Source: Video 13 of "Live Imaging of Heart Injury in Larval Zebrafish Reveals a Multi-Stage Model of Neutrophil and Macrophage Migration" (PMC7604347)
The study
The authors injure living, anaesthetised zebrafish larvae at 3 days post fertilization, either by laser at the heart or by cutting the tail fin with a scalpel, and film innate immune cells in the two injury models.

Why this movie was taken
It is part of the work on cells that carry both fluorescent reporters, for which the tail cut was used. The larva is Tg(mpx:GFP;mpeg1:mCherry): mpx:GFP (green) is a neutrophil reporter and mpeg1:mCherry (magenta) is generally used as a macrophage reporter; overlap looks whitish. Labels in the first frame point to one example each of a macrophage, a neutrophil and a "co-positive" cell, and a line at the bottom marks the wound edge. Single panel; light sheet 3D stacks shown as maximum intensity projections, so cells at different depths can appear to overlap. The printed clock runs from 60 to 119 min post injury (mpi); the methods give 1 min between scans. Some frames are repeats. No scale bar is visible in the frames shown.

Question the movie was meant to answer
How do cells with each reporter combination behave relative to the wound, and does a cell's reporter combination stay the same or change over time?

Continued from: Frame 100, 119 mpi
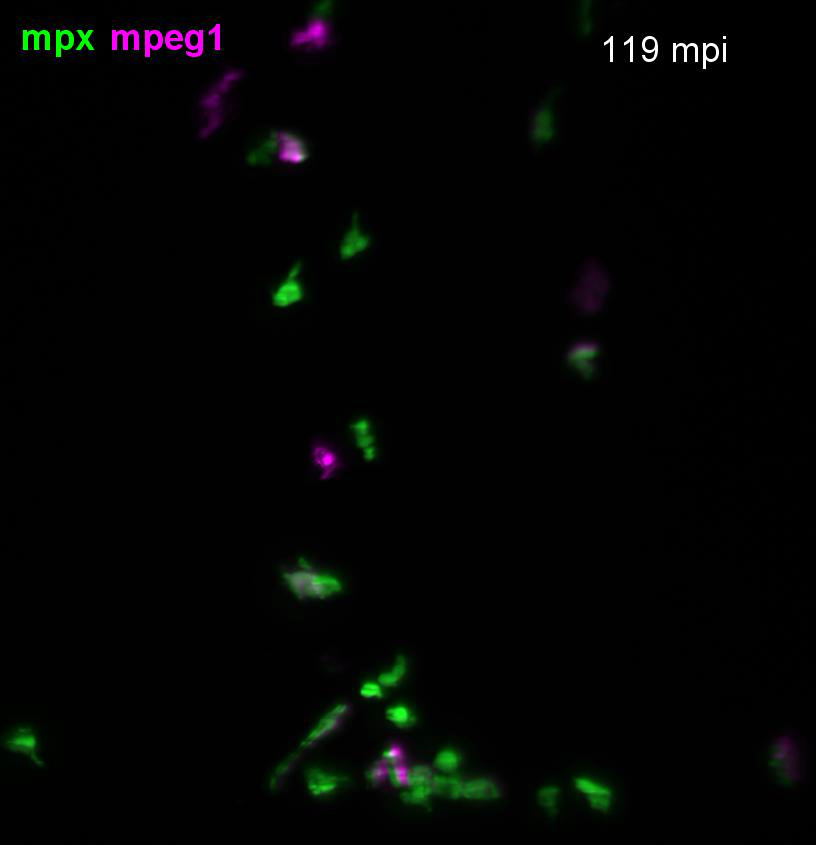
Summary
After a fin cut, wound cues recruit leukocytes that crawl by extending and retracting protrusions. By 60 mpi, neutrophils carrying mpx:GFP already lined the edge, and more kept arriving until 119 mpi. Their paths were only biased toward the wound: cells paused, turned aside or moved along the cut, and one travelled outward from about 96 mpi before running back by 109 mpi, so early retreat was not always lasting departure. Double-reporter cells were similarly mobile. One reached the wound by about 72 mpi, then made excursions of a few cell lengths away from it. The brighter one, the cell indicated at the start, retreated around 80–87 mpi, turned back and joined the edge by 108 mpi. mpeg1-only cells mostly reshaped in place. The compact one made roughly the same net displacement over the whole hour as the co-positive cell farther along the fin made between 60 and 68 mpi. An mpeg1 cell at the edge spread into lobes and lost more than 90% of its mCherry between 72 and 73 mpi; it may have died or left the imaged volume. Several GFP cells passed mpeg1 cells without visible label transfer.

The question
The movie answers largely, for a few cells over one hour. For behaviour, 60, 68, 96 and 109 mpi show GFP-only cells accumulating at the wound, co-positive cells crawling toward, along and away from it, and mpeg1-only cells creeping or staying put. Minute-to-minute steps of tracked co-positive cells matched those of GFP-only cells and were roughly three to four times those of the compact mpeg1 cell, so co-positive cells move more like neutrophils. For stability, no cell clearly switched. Once a position-dependent misalignment of the channels is allowed for, GFP and mCherry fill the same outline in each co-positive cell. The indicated cell's mCherry-to-GFP ratio was about 1.4 at 60, 80 and 119 mpi, before and after it reached the wound. One hour cannot exclude slower change, because both proteins probably persist. Crowding, cells entering or leaving the volume, and projection overlap limit tracking at the edge.

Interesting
First, a second set of GFP cells, including the one labelled as the neutrophil, carries weak mCherry throughout the cell (60, 96 mpi). Their ratio, about 0.2–0.5, lies above a clear gap from GFP-only cells at about 0.1, so bleed-through is unlikely; the one-sided fringe is only channel misalignment. This suggests graded reporter content. In other work, sorted mpx:GFP cells had no detectable mpeg1 transcript, whereas mpeg1 cells had low mpx (PMC6499218), so retained protein, a macrophage-related subset or differences between transgenes are all possible. Confidence in the weak signal is good; its origin is open. Single-reporter controls and RNA sequencing of sorted co-positive cells would test it.

Second, a fringed GFP cell at the edge repeatedly stretches outward and draws back from about 81 to 119 mpi, its bulk shuttling along one line (89, 94, 96, 104 and 112 mpi). Adhesion or competing cues may tether it. The shape is clear, the cause speculative. Longer tracking with actin or polarity reporters, plus chemokine-receptor or integrin inhibition, could separate these.

Third, GFP-only cells repeatedly emerge beside the deepest mpeg1 cells and move woundward (92, 109 mpi). They may share an entry route, or the macrophages may guide them. The pattern is suggestive; guidance is a guess. Macrophage ablation, vessel labelling and full 3D tracking would distinguish them.

